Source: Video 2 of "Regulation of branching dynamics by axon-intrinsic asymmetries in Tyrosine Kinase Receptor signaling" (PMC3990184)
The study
The authors ask how axon branches form in the Drosophila nervous system and what the Epidermal Growth Factor Receptor (EGFR) does in it. They change EGFR function in neurons and image brains and cultured primary neurons.

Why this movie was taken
It is part of the description of where EGFR lies in living neurons. Primary neurons from Drosophila embryos, grown in culture for 4 days, express EGFR tagged with GFP at its C-terminus (UAS-EGFR-GFP) under the elav-Gal4 driver. No other transgene or drug is mentioned for this movie. Single panel, one fluorescence channel. The colours look like the false-colour heat map of GFP intensity used in the related figure (dark blue low, through purple and red to yellow high), though the caption does not give a colour scale. Images every 4 s, 31 frames, so about 2 min if all are consecutive. No clock or scale bar.

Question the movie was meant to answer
Where is EGFR-GFP in the axon, its branches and filopodia, and does its distribution change over time?

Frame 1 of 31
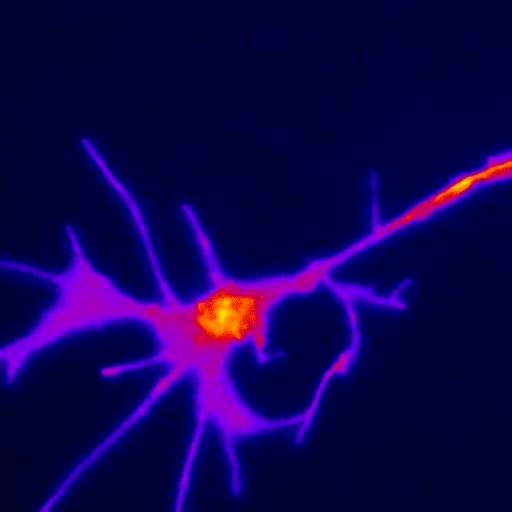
The system is a living Drosophila neuron whose processes carry EGFR-GFP, a receptor tyrosine kinase tagged on its cytoplasmic tail. EGFR normally binds ligand at the cell surface, dimerises and signals, and is then internalised for recycling or degradation. The tag marks surface and internal receptor alike, and reports location, not activity. In other neurons, actin-based filopodia extend and retract within minutes, and the few that are stabilised and invaded by microtubules can become branches. The movie asks whether receptor is shared evenly among such protrusions and whether that sharing shifts.

The neuron has already built a branched arbor. A thick process, probably the axon shaft, joins a spread region with thin membrane webs and many filopodium-like extensions. That region resembles a large growth cone or branching terminal, though its bright centre could instead be a small cell body. Receptor is most abundant in this centre and along the outer shaft, probably in membrane stores and transport vesicles, although greater thickness also raises signal. The webs and most fine processes carry less, but receptor is not uniform there: it is concentrated in a swelling on the curved side branch and, more weakly, at the tip of one short protrusion and as a bead midway along the filopodium above the centre. Whether these pools move cannot be judged yet.

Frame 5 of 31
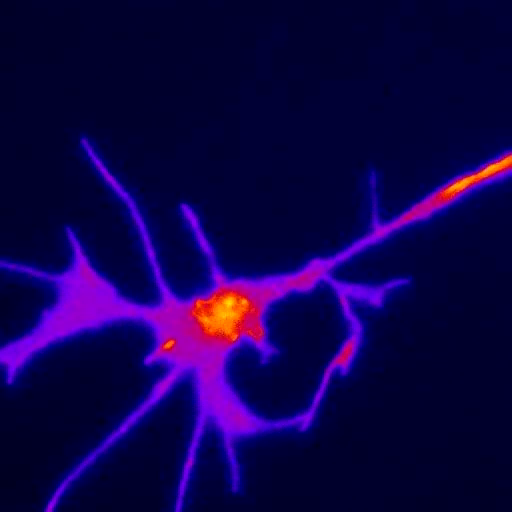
The neuron is withdrawing one filopodium while keeping most of its neighbours, so protrusion stability is decided locally. The short process with receptor at its tip is still extended for about 4 s, then kinks and collapses to a stub within roughly the next 8 s. The kink suggests slackening, perhaps from lost tip adhesion, with actin retrograde flow or myosin pulling it in; neither is labelled.

EGFR-GFP stays concentrated at the tip as it shortens, and by 16 s a compact, much brighter spot lies at the filopodium's base. Retraction has probably carried the tip pool inward and packed it together, as folded membrane or internalised vesicles. An unrelated vesicle coming into focus is also possible.

On the side branches, the forked tip loses much of one prong and keeps the other, and the short spur at the far end of the curved branch shortens. The receptor-rich swelling there persists, shifting only slightly, so this pool is steadier than the filopodial one.

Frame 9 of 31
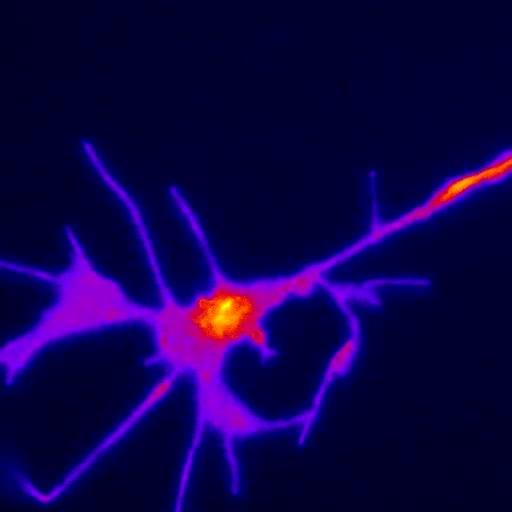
The neuron is now re-extending protrusions it had just shortened, so these tips are still exploring and the earlier retractions did not commit it to losing them. The surviving prong of the forked branch and the spur on the curved branch both lengthen. The filopodium above the receptor-rich centre also grows for about 8 s, thinning as it does, then stalls; actin assembly at the tips probably drives this growth. While its tip advances, the receptor bead along its length fades and slips toward the base, so receptor and tip can move in opposite directions. Actin retrograde flow could carry it, as proposed for EGFR in filopodia of other cells (PMC2518865). The long process beside the collapsed filopodium swings and kinks sharply in the last 4 to 8 s, suggesting lost adhesion or slack, without clear retraction.

The compact receptor spot left by that collapse fades within about 8 s and is gone by 16 s, so it was not a lasting store. Folded membrane may have flattened and let receptor spread, or a vesicle may have left focus. Meanwhile EGFR-GFP builds up near the base of the kinked process. This pool was already forming before the kink, and no spot is seen travelling to it from the collapse, so transfer is unproven. The swelling on the curved branch persists, again the steadier pool.

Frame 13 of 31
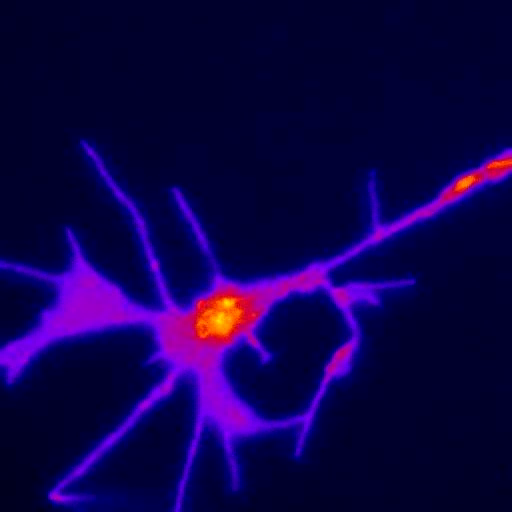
The neuron is redistributing receptor within processes that mostly keep their bases and lengths. The EGFR-GFP pool near the base of the kinked process holds for about 8 s, then dims over the next 8 s as a weaker bead appears just farther out. Receptor may have spread outward, or slack membrane may be bunching at a new place; no carrier links the two sites. The pool flanking the short inward-facing protrusion also disperses, leaving it thinner. A small bead forms in the longest upper filopodium and shifts a little toward its base while the tip stays put, so this one does look like inward movement. In the outer shaft, a continuous receptor-rich stretch dims and resolves into two clumps, which fits shifting membrane cargo, although focus could contribute.

The kinked process swings its distal segment through to the opposite side, so this end is poorly anchored. The brief bright tip spot may just be that segment viewed end-on.

Protrusions remain independent: the forked branch's prong shortens slowly while the curved branch's spur keeps lengthening. The receptor-rich swelling near that spur persists, still the steadiest of the small pools.

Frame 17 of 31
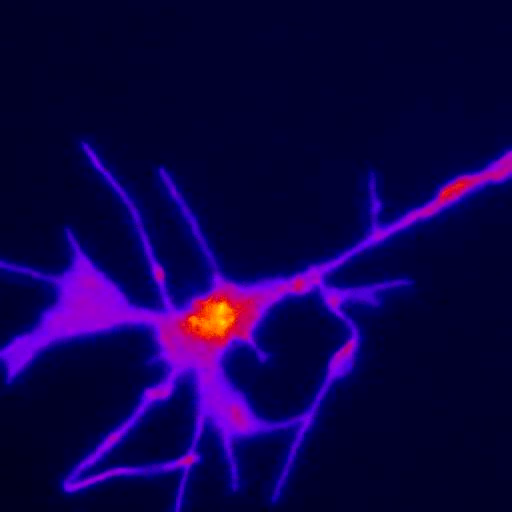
The neuron is extending some protrusions while a neighbour goes slack. The curved branch's spur lengthens at a nearly constant pace through all 16 s, and the filopodium above the receptor-rich centre resumes growth. Steady tip actin assembly outpacing retrograde flow is the likely cause. Both advance without a strong EGFR-GFP spot at the tip, so visible receptor enrichment there is not needed for short-term growth.

The kinked process folds further, and its distal segment comes to lie across a neighbouring filopodium, then slides toward that filopodium's base. This could be weak contact or simple crossing, and overlap may brighten the spot there. The kink spot fades as the segment comes into focus, supporting the end-on explanation.

The bead in the longest upper filopodium brightens and keeps creeping toward the base although the tip does not retract, which fits receptor riding inward on actin backflow, a normal feature of Drosophila growth-cone filopodia (PMC3065487). Near the kinked process's base, the beads merge into a thickened, buckled stretch that also shifts inward, so slack membrane may be gathering there. The inner-shaft bead forms in place, more like local clustering. In the outer shaft, one clump shifts slightly inward and dims, while the curved-branch swelling persists but weakens.

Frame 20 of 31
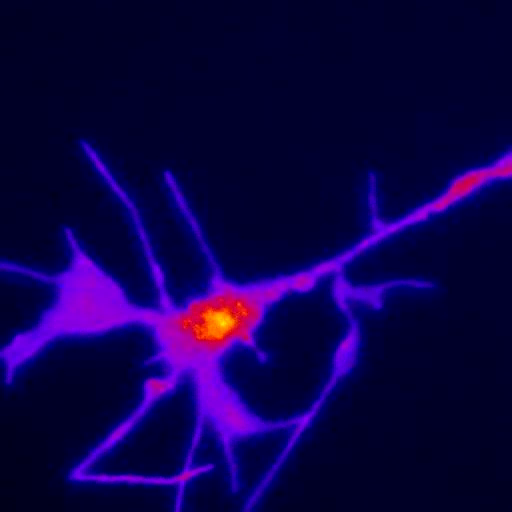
The side branch is shifting its junction outward along the shaft, so the junction is not yet fixed even though the branch survives. The slide takes place within about 12 s, mostly in the last 8 s, and straightens the branch's first segment. The inner-shaft bead moves slightly outward too, while a protrusion farther along the shaft stays put. This fits tension pulling a weakly anchored base along with nearby membrane, though membrane remodelling is also possible. The forked branch's prong resumes growth and thins. The curved branch's spur lengthens until its tip leaves the imaged field, while the filopodium above the centre stalls and only swings.

The kinked process straightens its distal segment, and its tip now passes beyond the neighbouring filopodium. The bright spot stays at their crossing as the crossing shifts, favouring overlap over a receptor pool or firm contact.

EGFR-GFP fades in the beads of the long filopodium and inner shaft, the patch in the web and an outer-shaft clump. At the kinked process's base it instead becomes brighter, more compact and a little closer to the centre. Simple bleaching therefore cannot explain everything. The curved-branch swelling dims further: its position is steady, but its receptor content may not be. The centre resolves into granules toward the shaft, probably vesicles, without visible export.

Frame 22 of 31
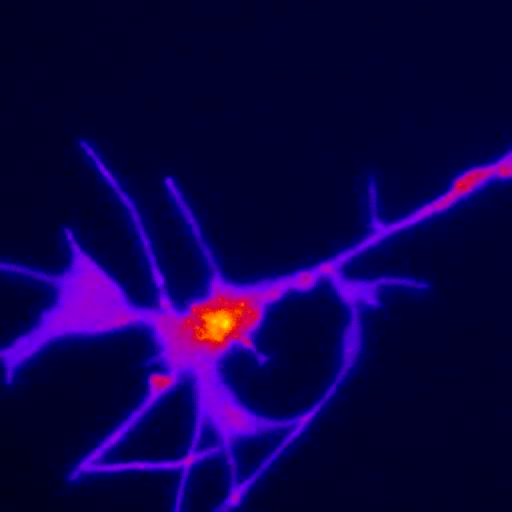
The side branch's junction now slides part of the way back toward the receptor-rich centre, so its outward shift has not settled. Over about 8 s the first segment tilts, with its shaft end moving inward while the part just below it does not, and the curved branch smooths into an arc. This fits changing tension on a weakly anchored branch. The forked prong's tip moves inward slightly. The branch's swelling lengthens and dims further as the branch straightens, so stretching or thinning may contribute to its fading.

The curved branch's long spur swings sideways as a neighbouring filopodium extends toward it, and the two meet by 8 s. EGFR-GFP signal rises there, but overlap could explain it, and adhesion is untested. The kinked process's distal segment lifts and seems to pair with its proximal part at the bend, while the filopodium above the centre shortens slightly.

Receptor at the kinked process's base becomes brighter and more compact and creeps farther inward, as does the fading bead in the longest upper filopodium. Inward drag of cargo or bunched membrane would fit both. A bead also appears at the branch junction, but delivery into the branch is not seen.

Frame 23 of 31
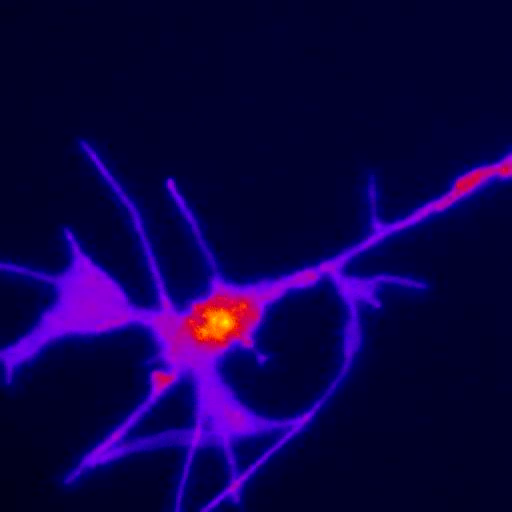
The kinked process is swinging its distal segment freely, so the earlier crossing with the neighbouring filopodium was not a firm attachment. Within 4 s the segment arcs toward the receptor-rich centre and reaches the edge of the web. It looks broad and faint, probably because it moved during the exposure or lifted out of focus, so this is not evidence of receptor loss. The bright spot at the old crossing disappears as the segment leaves, which again favours overlap over a receptor pool.

The curved branch's spur now clearly crosses its neighbour, whose tip projects beyond the crossing. The signal there stays at the intersection, so overlap explains it better than receptor gathering at a tip-to-tip contact.

The bead in the longest upper filopodium is gone after creeping to near the base, so its receptor may have merged with the web or simply dispersed. EGFR-GFP beads at the branch junction and in the nearby inner shaft lose definition, consistent with transient clusters or small focus shifts. The filopodium above the centre, already shortening, now carries a brighter spot at its tip; membrane packing or a tip turned end-on could cause this. The pool at the kinked process's base persists, slightly closer to the centre. The short inward-facing protrusion thins at its neck but keeps its small tip swelling.

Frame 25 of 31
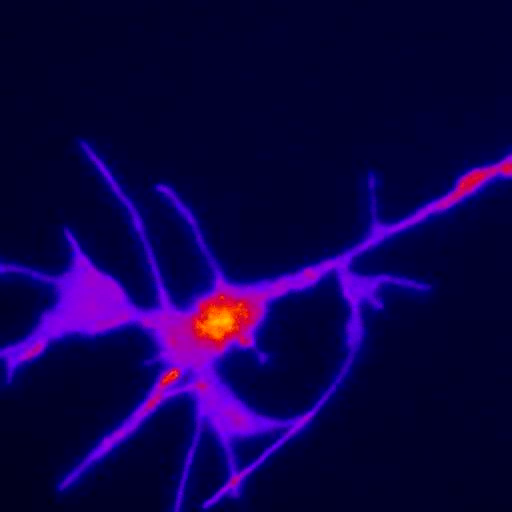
The kinked process is folding back alongside itself, and EGFR-GFP is being packed more tightly at its base. The distal segment regains a sharp outline within 4 s, confirming that its earlier faintness was motion or defocus rather than receptor loss. By 8 s most of it lies along the proximal part, with only its end splayed toward the web. Membrane adhesion could be zipping the two together, though a flexible, poorly anchored process could simply fold this way. The doubled stretch looks brighter probably because two processes overlap.

The base pool is different: it narrows, brightens and shifts slightly toward the centre, suggesting gathered membrane or cargo. A new receptor patch also appears in the far web's tapering arm, with no visible source.

The side branch's junction slides outward again, carrying the forked prong with it, so its anchorage is still loose. The filopodium above the centre bends at its tip, while the curved branch's spur draws back slightly, ending its long advance for now.

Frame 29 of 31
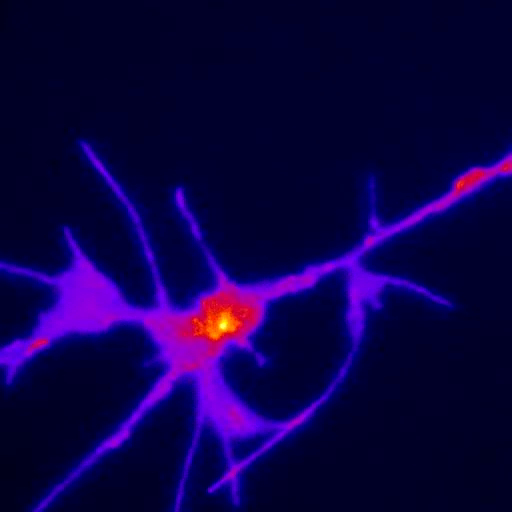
The neuron is emptying the compact receptor pool at the kinked process's base toward its centre, completing the pool's earlier inward creep. EGFR-GFP peaks there at 4 s, lies in a streak pointing inward by 8 s, then dims at the central region's edge. This fits membrane or cargo being drawn in and dispersing. The inner part of the streak is less certain: the folded-back end of the kinked process slides up beside the pool at 4 s, so overlap probably adds to it. The centre's brightest spot was already sharpening at 4 s, before the streak formed, so it probably reflects local vesicle clustering or focus rather than arrival of this pool.

The kinked process's splayed end is no longer separate by 4 s, and its far end then advances steadily, becoming thin. Sliding or unfolding of the doubled stretch could explain this without new growth.

The side branch's junction slides outward again as the forked prong lengthens and bends. The curved branch's spur retracts while the filopodium it crosses lengthens slightly, so control remains local. The far-web patch brightens and shifts a little inward. A receptor bead appears in the shaft near a short protrusion at 8 s and barely moves for 8 s. A separate, weaker bead appears inside that protrusion while the shaft bead is still present, so it is not the same bead having entered.

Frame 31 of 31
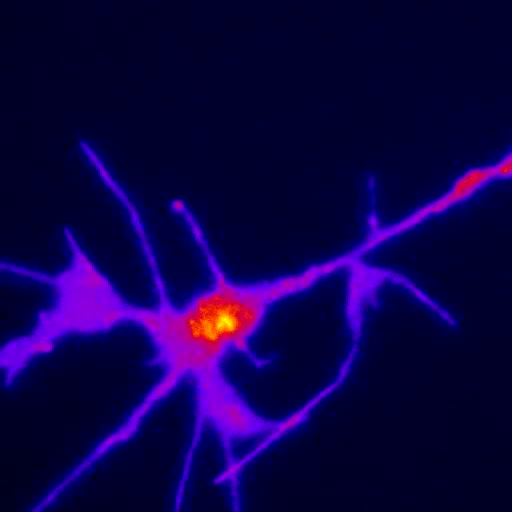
The neuron is retracting the filopodium above its receptor-rich centre while other protrusions hold or extend. Its tip thickens by 4 s and becomes a compact EGFR-GFP bead by 8 s. As in the first collapse, membrane may be packing together as the tip withdraws, but this tip was already bending, so an end-on view or local thickening could explain the bead.

The curved branch's spur keeps retracting as the branch's arc sharpens into a corner, suggesting local buckling. The forked prong swings and lengthens slightly, the crossed filopodium extends, and the short inward-facing protrusion sends out a thin side tip.

The shaft bead disappears by 4 s while signal strengthens at the adjacent protrusion's base. This could be entry, but signal was already there and no passage is seen. The far-web patch and the residual signal at the centre's edge also fade.

Over two minutes, EGFR-GFP is uneven and mobile. The centre remains rich and the outer shaft stays richer than most processes despite losing much of its signal. Small protrusion pools are transient, and those that could be followed moved toward the base. No link to lasting branch stabilisation is shown.

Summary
The neuron keeps a branched arbor with receptor-rich regions while its fine protrusions extend, fold and retract independently. Actin assembly, retrograde flow and local adhesion probably drive this, but none is labelled. Kinking, lateral drift and actin backflow are normal in Drosophila growth-cone filopodia (PMC3065487). EGFR-GFP stays most abundant in the centre. The outer shaft becomes clumped and loses about 40% of its displayed signal by 76 s, against about 11% for the rest of the imaged neuron.

By 16 s, one filopodium with receptor at its tip has collapsed, leaving a bright basal spot that is gone by 32 s. The filopodium above the centre lengthens until about 64 s, holds until 76 s, then shortens and bends, ending with a bead at its tip at 120 s. A long process folds sharply by 48 s, doubles back by 96 s and is straight again at 120 s. The receptor pool near its base creeps inward from about 56 s, is brightest at 100 s, and disperses at the centre's edge by 112 s. The curved branch's spur lengthens until at least about 88 s, with its tip outside the field from 72 to 92 s, and then retracts. The side branch's junction slides back and forth, ending farther out along the shaft. The longest upper filopodium keeps its length, but a receptor bead in it creeps toward the base between 40 and 84 s.

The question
The movie answers partly. EGFR-GFP is present in the shaft, side branches and filopodia, but unevenly: frame 1 shows a rich centre and outer shaft, with smaller pools in a branch swelling, at one filopodial tip and midway along another filopodium. The distribution changes within seconds to tens of seconds. The tip pool moves inward and disappears (frames 1–9), a bead in the longest upper filopodium moves inward (frames 11–22), the branch swelling fades (mainly frames 14–25), and a basal pool moves inward, compacts and then disperses (frames 15–29). Bleaching, focus and thickness affect brightness but cannot explain all of these opposing local changes. The movie does not separate surface from internal receptor, report signalling, or show whether local receptor decides which protrusions become branches.

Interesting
1. Receptor clusters in four thin processes moved toward the base: the collapsing tip (frames 1–5), the bead above the centre (5–7), the bead in the longest filopodium (11–22) and the kinked process's pool (15–28). Two did so while the tip grew or stayed still, so retraction alone does not explain them. Actin retrograde flow, proposed to carry EGFR along protrusions in other cells (PMC2518865), could drag them; bunched slack membrane is likely in the kinked process. Confidence is moderate for direction, low for cause. Test: image EGFR-GFP with labelled actin and a neutral membrane marker, then block flow and, separately, endocytosis.

2. Compact tip signal accompanied withdrawal in two filopodia (frames 1–5, and 23 and 29–31), while extending tips lacked strong spots. Receptor might be gathered for internalisation, or membrane might simply pack together or turn end-on. Confidence is low with two filopodia. Test: score tip receptor against a membrane marker across many filopodia.

3. The branch junction slid along the shaft in both directions, with a net outward shift (frames 1, 20, 31), while a protrusion farther along the shaft barely moved. The branch swelling dimmed and came to lie nearer the junction. Young branches may be weakly anchored and pulled by tension, stretching the swelling; inward cargo movement could also contribute. The movement is clear, the cause uncertain. Test: label microtubules and adhesions, cut the branch by laser on either side of its apparent contact with the web arm, and photoconvert receptor in the swelling.

